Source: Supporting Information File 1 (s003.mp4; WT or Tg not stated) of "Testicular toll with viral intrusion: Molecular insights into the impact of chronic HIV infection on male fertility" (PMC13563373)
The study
The authors compare wild-type Fischer 344 male rats with HIV-1 transgenic (Tg) males of the same strain, aged 10–12 weeks, which carry an HIV-1 provirus lacking gag and pol. They examine testis, hormones, gene expression and sperm.

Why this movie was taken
It is part of the motility assessment. Sperm were released from minced cauda epididymides into M2 medium at 37°C for 10 min, placed on a slide and recorded with an AmScope MU1003 camera; such videos were analysed with the ImageJ CASA (computer-assisted semen analysis) plugin. No fluorescent marker is described; the image is grey transmitted light, one panel. The legend says recordings were made immediately after capacitation, under identical imaging conditions, and are shown at real-time speed. No clock or scale bar is visible in the frames seen, and many frames are repeats. Unsure: neither the file nor those frames say whether these sperm are wild-type or Tg.

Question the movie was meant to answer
How do the sperm move, in path, speed and tail beating, and does this differ between wild-type and Tg males?

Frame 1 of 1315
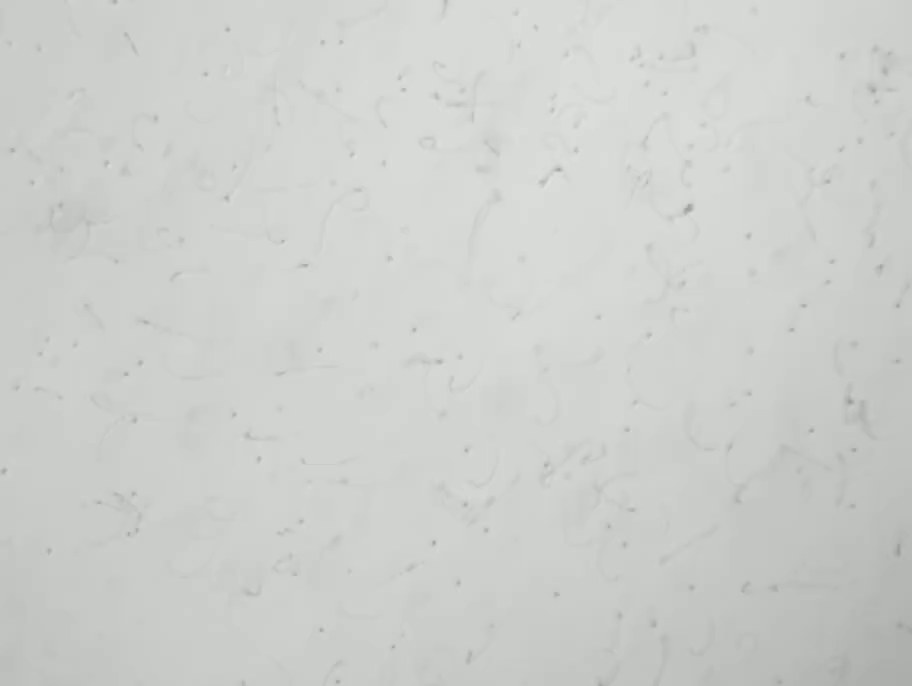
These are rat sperm freshly released from the cauda epididymis, each built to turn ATP into swimming. A rat sperm has a hooked head and a very long flagellum, known from other work to be close to 0.2 mm. Mitochondria sheathe its midpiece, while glycolytic enzymes line the fibrous sheath of the principal piece. Dynein motors slide the axonemal microtubules against one another, and stiff outer dense fibres turn that sliding into slow, large bends. Sperm are stored nearly quiescent in the cauda; dilution into warm medium normally starts beating through bicarbonate, cAMP and PKA, with calcium entry through CatSper shaping the waveform. The experiment asks whether carrying the HIV-1 provirus alters this machinery, but this animal's genotype is not stated.

Here the sperm lie mostly dispersed, with a few groups where cells overlap or perhaps stick together. Some flagella are nearly straight, others arc or curl into hooks, as expected if cells were caught at different beat phases, though immotile sperm can also hold a bend. The many small dots without a visible tail could be heads whose thin flagella are out of focus, shed cytoplasmic droplets, or other cells and debris from mincing. One frame cannot show which sperm are beating or progressing.

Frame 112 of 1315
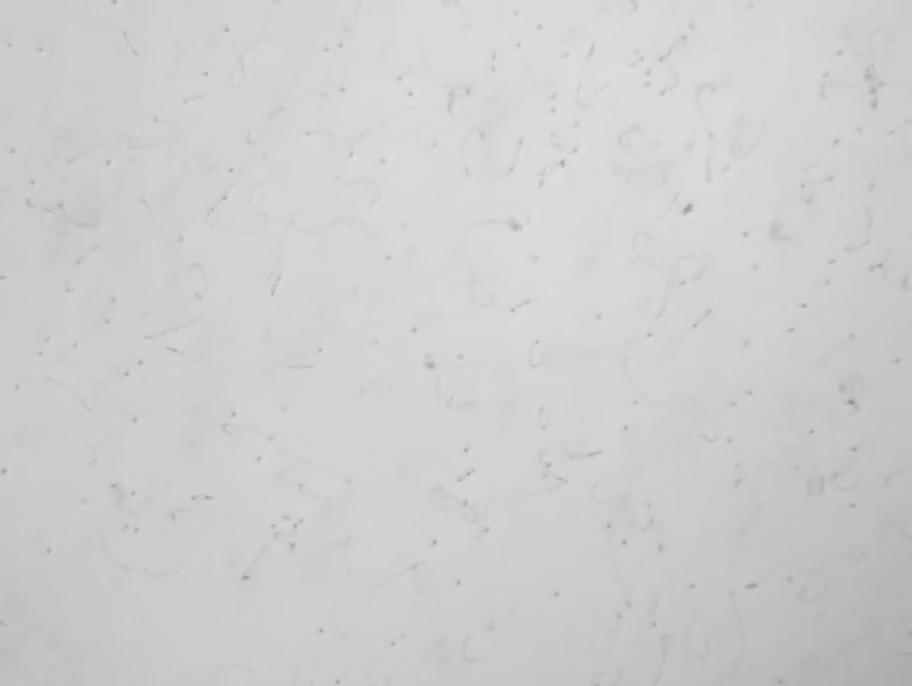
Many of these sperm are bending under their own power. Between the two frames most of the recognisable flagella have changed position, orientation or curvature. Most of the small sharp dots around them hold their places, while a fainter set creeps together by roughly a tenth of a flagellum's visible length, so the medium has a weak drift. That drift is too slow and too uniform to reshape tails, so dynein-driven beating is the better explanation, and the ATP supply and activating signals must be working in these cells. Some sperm appear as sharp short rods and others as faint loops, probably because they lie at different depths.

Motility is mixed. A few sperm barely move, and the clump near the right edge changes shape without leaving its spot, as if sperm were beating while tethered there. Near the dark body, one sperm arrives and then stays almost in place.

The fixed dots now look less like heads of swimming sperm; shed droplets, other cells or immotile heads fit better, and CASA could miscount them as immotile sperm. Beat frequency and individual paths cannot be read at this spacing.

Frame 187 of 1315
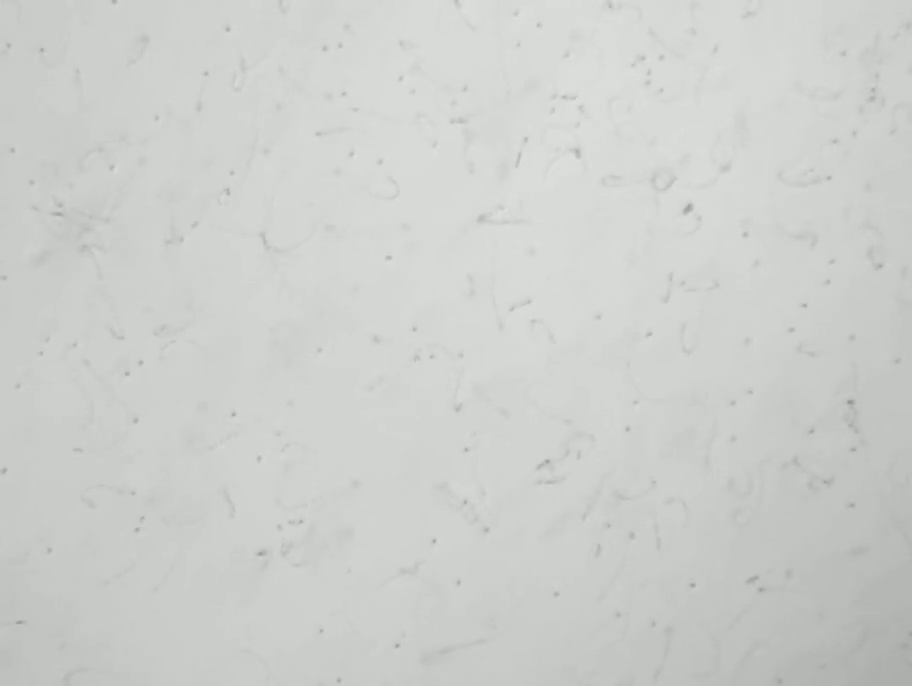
Many of these sperm beat without getting far, so an active axoneme is not the same as progress. Below the dark body, one dot stays exactly in place throughout while flagella swing through different arcs around it; it may be a held sperm head, or a stuck particle on which sperm are caught. A neighbour turns and bends from a rod into a hook but drifts only slightly. Heads probably stick to the glass or to such points here, turning dynein work into pivoting; mouse sperm tethered at the head base likewise turn around the attachment point (PMC4354980). Weak or asymmetric bending, shaped by calcium and ATP supply, could also limit travel. Left of centre, another sperm does creep forward, by less than a flagellum's length.

Other sperm neither move nor change shape, and one keeps the same wide arc in every view, so a bend alone does not show beating. Near the left edge, several flagella come to cross in a star, probably sperm stuck to one another and beating against a shared anchor.

The curled tails do not establish hyperactivation, nor reveal the genotype.

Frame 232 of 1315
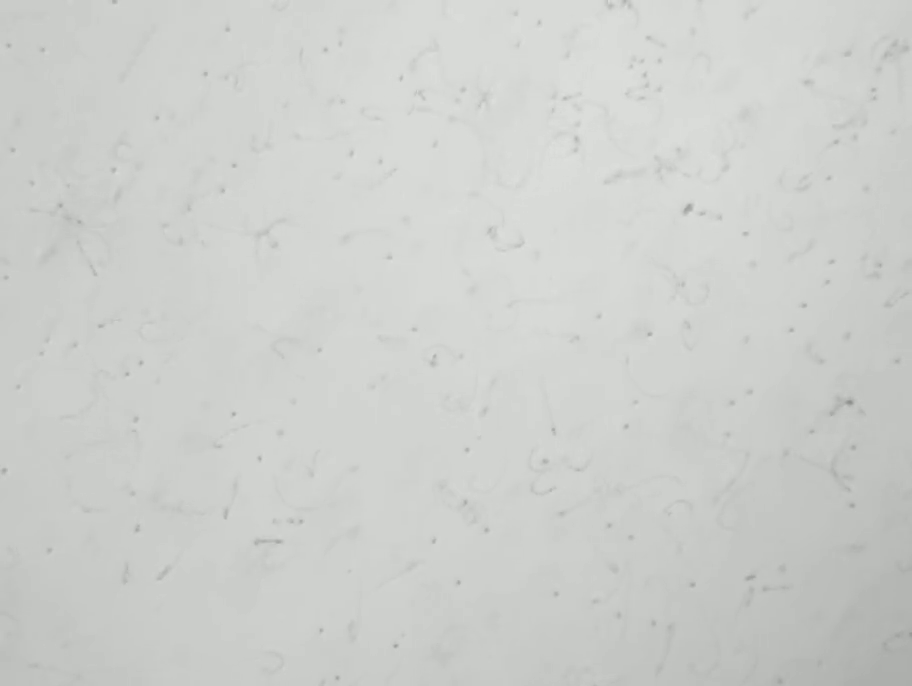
Much of the flagellar work here still goes into turning and bending around fixed points. Between the dark body and the loop-shaped sperm below it, two sperm come together; they then form a straight shaft meeting a hook, hold that arrangement for several views, and end as a compact tangle, having gone almost nowhere. Left of centre, flagella around one fixed junction open from a wide arc into a several-armed star, and the star near the left edge persists while its arms change angle. Persistent junctions favour adhesion, to glass or between cells, over chance crossings, although overlap at different depths could explain the brief contacts. In other work, rat sperm have been reported to group by their hooked heads, but the attachment cannot be resolved here.

Lower in the field, a looped flagellum opens through a V to a nearly straight rod, so its bend is probably active. The narrow loop and the wide arc nearby barely change, consistent with inactive axonemes.

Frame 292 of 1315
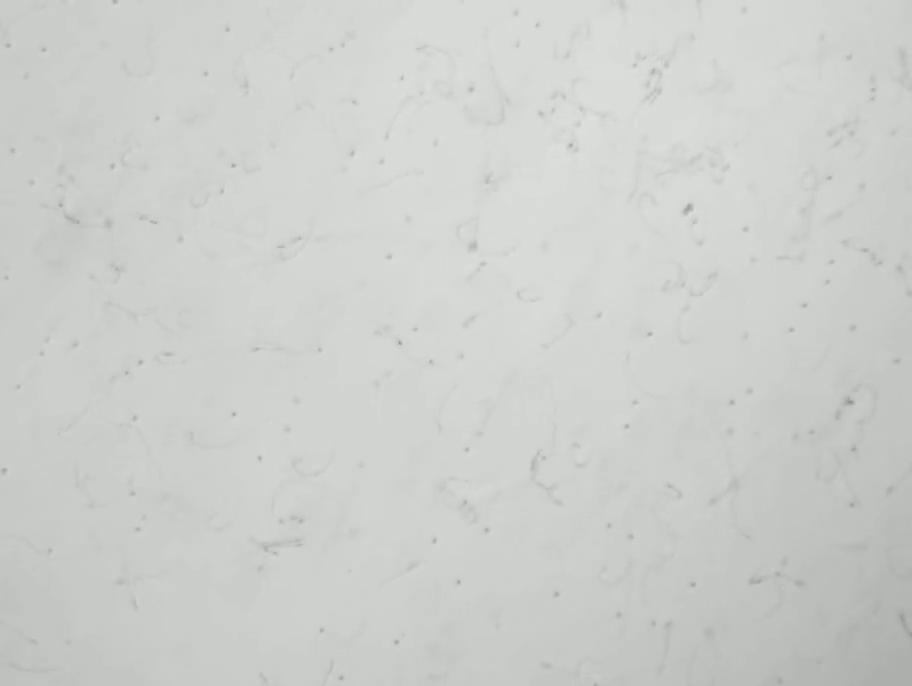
Attachment still decides what most of this beating achieves, though some junctions are proving temporary. A sperm apparently tethered to the dark body swings from pointing sideways to pointing down, bending on the way while its base stays put. Below it, the compact tangle reopens into several arms around the same point, as expected if the cells share an anchor and their dynein-driven bends cannot pull free. The junction left of centre, by contrast, loses its star shape, and the star near the left edge collapses to fewer arms, so these contacts may be weak or partly chance overlap.

The narrow loop I called inactive opens early into a J and then largely holds that shape; it may bend intermittently or have been tugged by its neighbour, whereas the wide arc keeps its curve. To the left of the arc, one nearly straight flagellum folds into a hook, holds it for most of the interval, and begins to unbend only in the last views. The release argues against failed sliding in that cell; a calcium-biased hold is possible. None of this separates wild-type from Tg.

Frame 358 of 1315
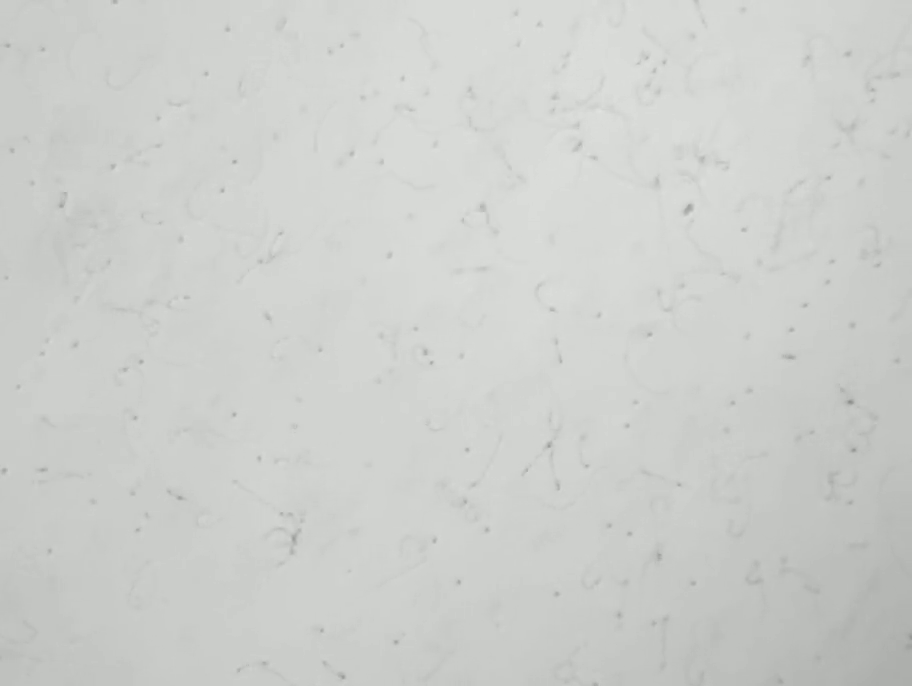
Single sperm here both bend strongly and hold still, so their motor activity looks intermittent or stalled at times. Near the centre of the field, a small C-shaped sperm becomes a short rod and then opens into a wider arc, moving only slightly. Just below it, the flagellum that had been hooked finishes straightening, swings upright into a short rod, and keeps that shape and place over the later views. Neighbours keep changing, so repeated frames do not explain the stillness. Dynein may have paused, ATP may be limiting, or the flagellum may be stuck along the glass. My reading of still cells as inactive therefore needs care. The wide arc has yet to bend, although since the first frame it has slid slightly past a fixed dot, as a passive body would in a weak drift.

Beating continues at shared anchors. Sperm left of the dark body turn from a loop into a several-legged figure, those lower down change from a hook to a branched star, and the lower-left clump reshapes without dispersing. Nothing here indicates genotype.

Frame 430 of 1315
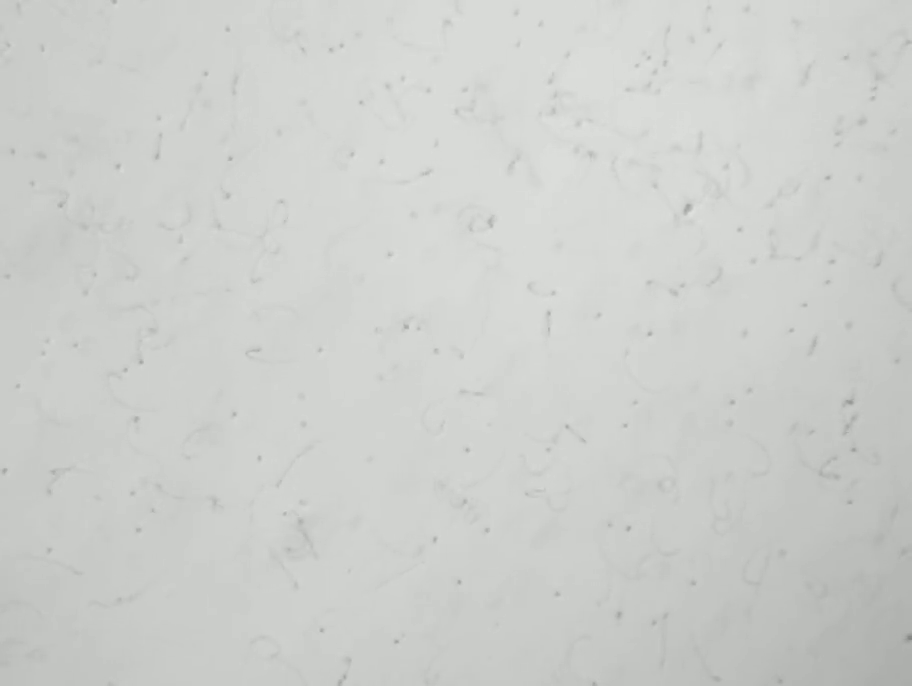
The pausing I suggested last time proves reversible in at least one cell. The sperm just below the C-shaped one, which had held a nearly straight rod, first stays put, then curls, hooks, straightens obliquely and ends upright as a rod again, all close to the same spot. Its dynein motors and ATP supply therefore still work, and lasting adhesion along its whole flagellum is unlikely; probably its head is held while beating stops and restarts. The C-shaped sperm above only rotates slightly and keeps its bend, as calcium-biased or stalled sliding could produce, and the wide arc keeps its curve.

Anchors differ in strength. Left of the dark body, flagella change from a legged figure through an open frame to a compact ring without leaving, and the lower-left clump persists with splayed arms. The lower branched star, however, breaks up, leaving a short rod and faint loops, so that contact was weak or partly overlap. Genotype remains undetermined.

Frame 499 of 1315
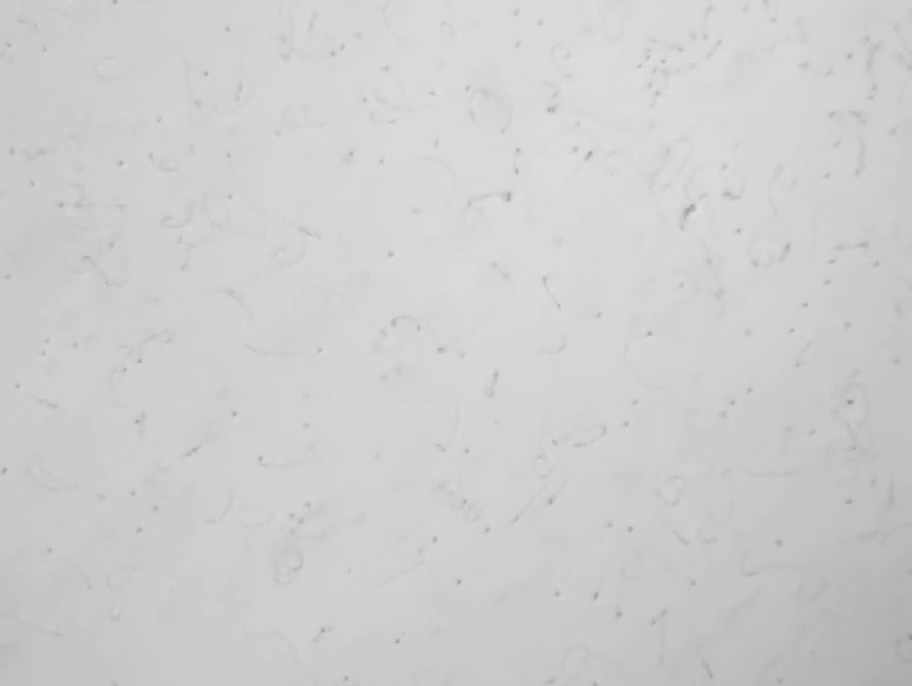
Both paired sperm near the field's centre still bend, but at different moments, as expected if each flagellum sets its own beat. The C-shaped sperm unfolds to an oblique rod, tightens into a hook and small loop, then straightens again close to its starting place, so the stalled bend I inferred was reversible. The rod below holds still for roughly the first half, then lengthens, fades and bends sideways. It was therefore pausing again; shifting calcium or ATP could gate such bouts, though contact with its neighbour may also have tugged it.

Left of the dark body, the compact ring unwinds into a sperm with a trailing tail. It advances about one visible shaft length, then stalls while the tail swings round, suggesting that release gave way to a new hold. The lower-left clump draws its splayed arms into a loop beside the same fixed dots, so that anchor persists. The wide arc keeps its shape. Progress remains brief, and genotype unknown.

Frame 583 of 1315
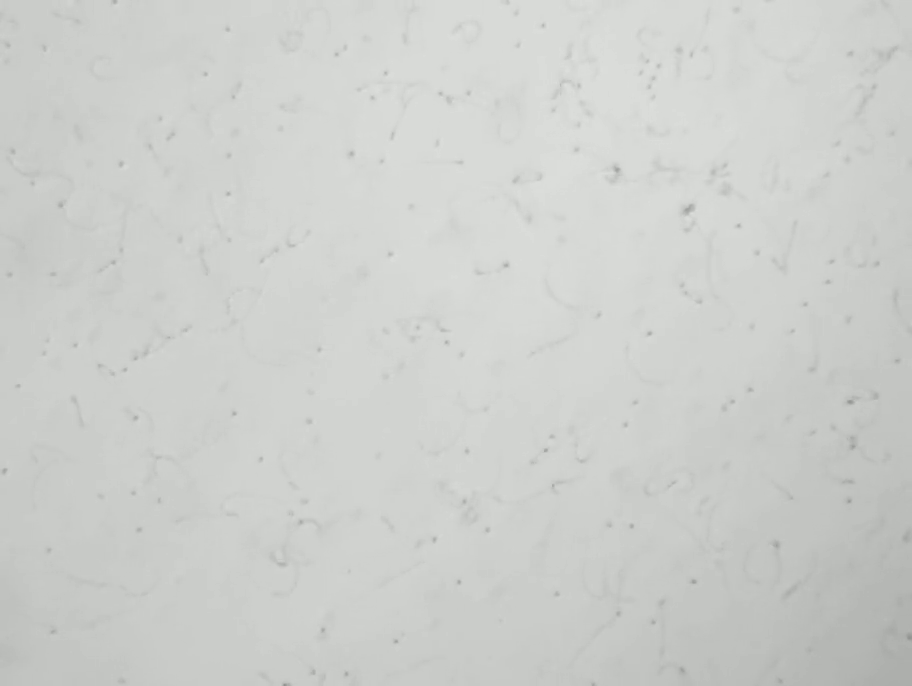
Contact between sperm here is brief and gains little distance, while single flagella again switch between stillness and bending. Left of the dark body, a short upright flagellum meets the sperm that had advanced and stalled; the two make an oblique, branched figure, then thin to a small rod and a faint strand, so any adhesion was short-lived. Just to their right, another sperm creeps a little, then stays as a compact, armed tangle, perhaps newly anchored.

Both members of the central pair pause and then restart. The formerly C-shaped sperm keeps a nearly straight rod through most of the interval, and lengthens and curves only at the end. The one below it curls early into a hook, holds that bend, then straightens into a long oblique shaft just as its neighbour curves, their ends meeting beside a fixed dot. The near-simultaneous change could mean that one pulled the other, though independent restarts remain possible. The lower-left clump keeps its anchor and the wide arc keeps its shape. Genotype remains open.

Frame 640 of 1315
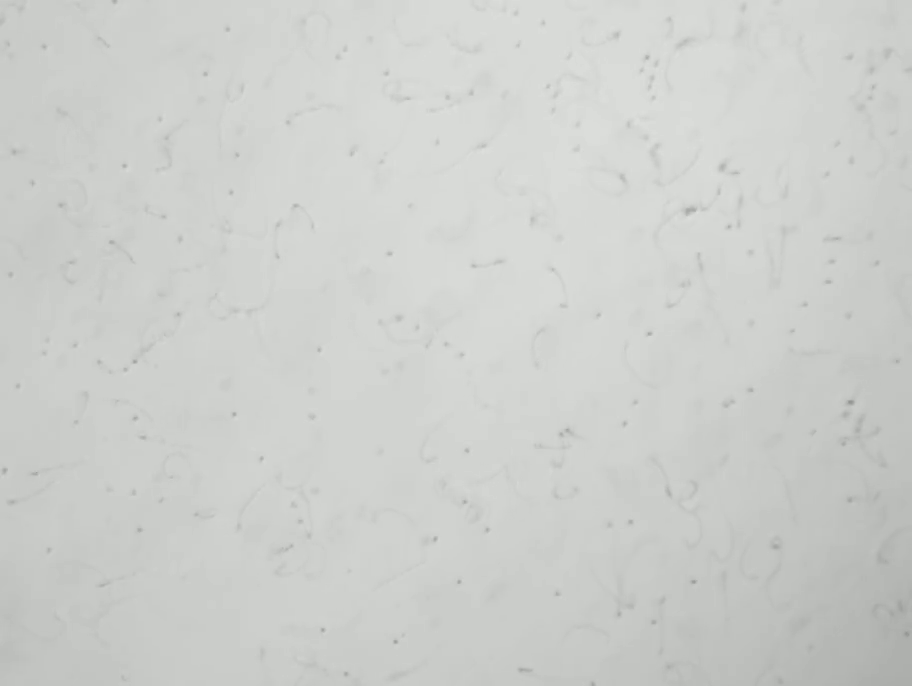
Several flagella here reorient while making little headway, so dynein activity is again turning cells more than propelling them. To the right of the wide arc, an upright sperm hooks at its lower end, swings through an oblique curve and finishes almost horizontal, turning through roughly a right angle with only modest displacement. The change proceeds in one direction across successive views; asymmetric bending near a loosely held end is probably responsible, though drift or tilt through focus could contribute.

At the dark body, a compact loop gives way to a long arc on one side and a curved arm on the other, as if separate tethered sperm were extending or coming into focus. Farther below, loose hooks and loops gather into a small cross that persists for several views, suggesting a new contact, although overlap remains possible.

A short C-shaped sperm near the centre flattens in place. The wide arc has never bent, yet since the first frame it has slid past a fixed dot by about a third of a flagellum's visible length. A tail glued along its length could not slide like that, so an inactive axoneme carried by weak drift is now more likely than adhesion. Genotype stays open.

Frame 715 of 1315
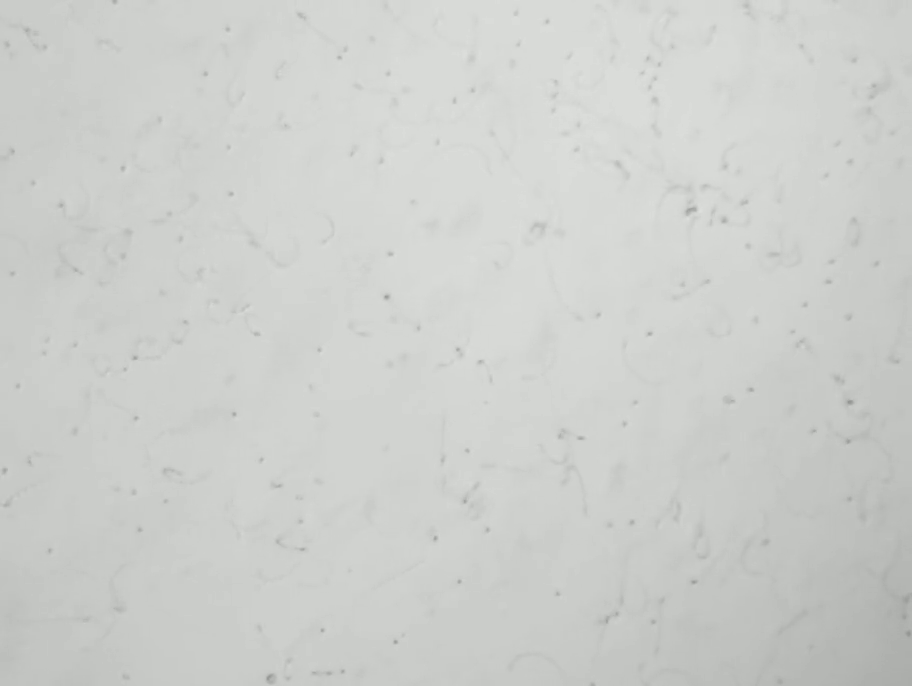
The sperm near the small cross stay tied to a common point while their flagella keep working. The short bar at its top holds its place as the arms below spread into legs, draw in and end as a long trailing tail. My overlap reading of the cross is therefore weaker; adhesion to glass, to a particle or between cells is more likely, with dynein-driven bends only swinging the free ends.

The dark body also seems to collect sperm: its long arc fades and returns hooked, while several short arms appear on the other side late on. These could be new arrivals held there, or tethered cells rising into focus. Below and to its right, a flagellum folds early from a long narrow V into a rounded loop, then reshapes without leaving, so strong bending gives little thrust.

Left of the dark body, a compact sperm becomes clear and then hardly travels, perhaps caught on the glass. The long thin tail that seems to trail from it is probably a second cell: the upper sperm of the central pair, which unbends from an arc to a nearly straight line just beneath it. The wide arc keeps its shape.

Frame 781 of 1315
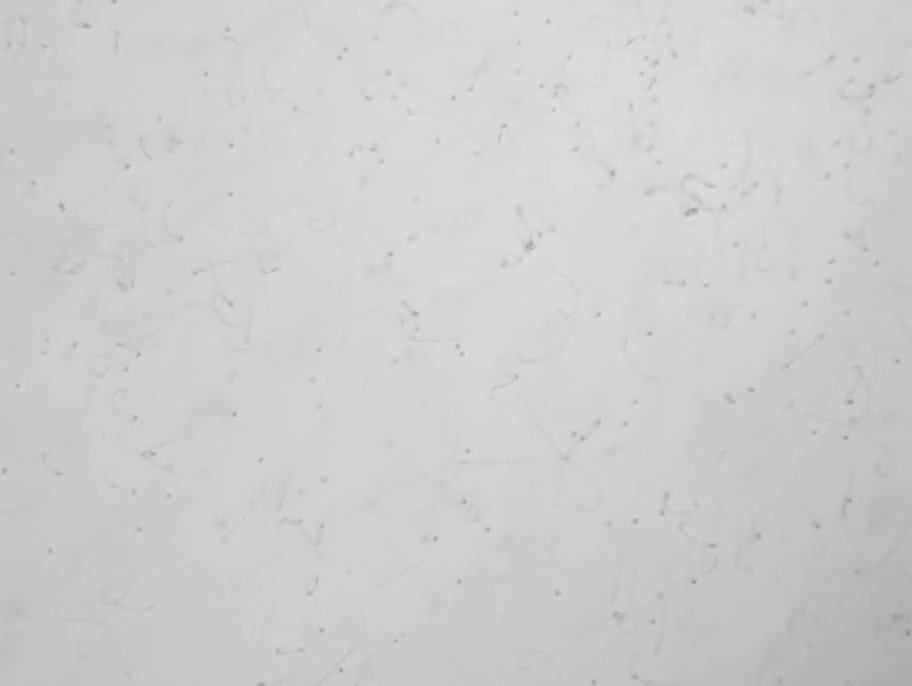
The flagellum below and to the right of the dark body completes a reversible change of bend without leaving its site: it opens early from a loop into a long, almost straight line, then curls back into a loop and a U before fading. Its dynein motors can therefore still bend it both ways, and probably a held head, rather than a locked axoneme, keeps it from progressing. Just left of it, a short oblique sperm pivots to horizontal and stays, probably on its own hold.

On the dark body, the long downward tail disappears while a hooked arm rises above and persists, so attached sperm keep rearranging. The compact sperm to its left turns upright and darkens, moving only slightly. Below it, clear of it by a gap, the long thin flagellum bows from a straight line into an arc, which confirms that it belongs to a separate cell.

At the small cross, the bar holds at first and then folds into a narrow oblique loop, but its base stays beside the same dot while the arms below redraw around their own junction. The hold therefore outlasts these bends. Right of the wide arc, a hooked sperm becomes an inverted U, then a straight oblique rod. The wide arc keeps its shape, and genotype is undetermined.

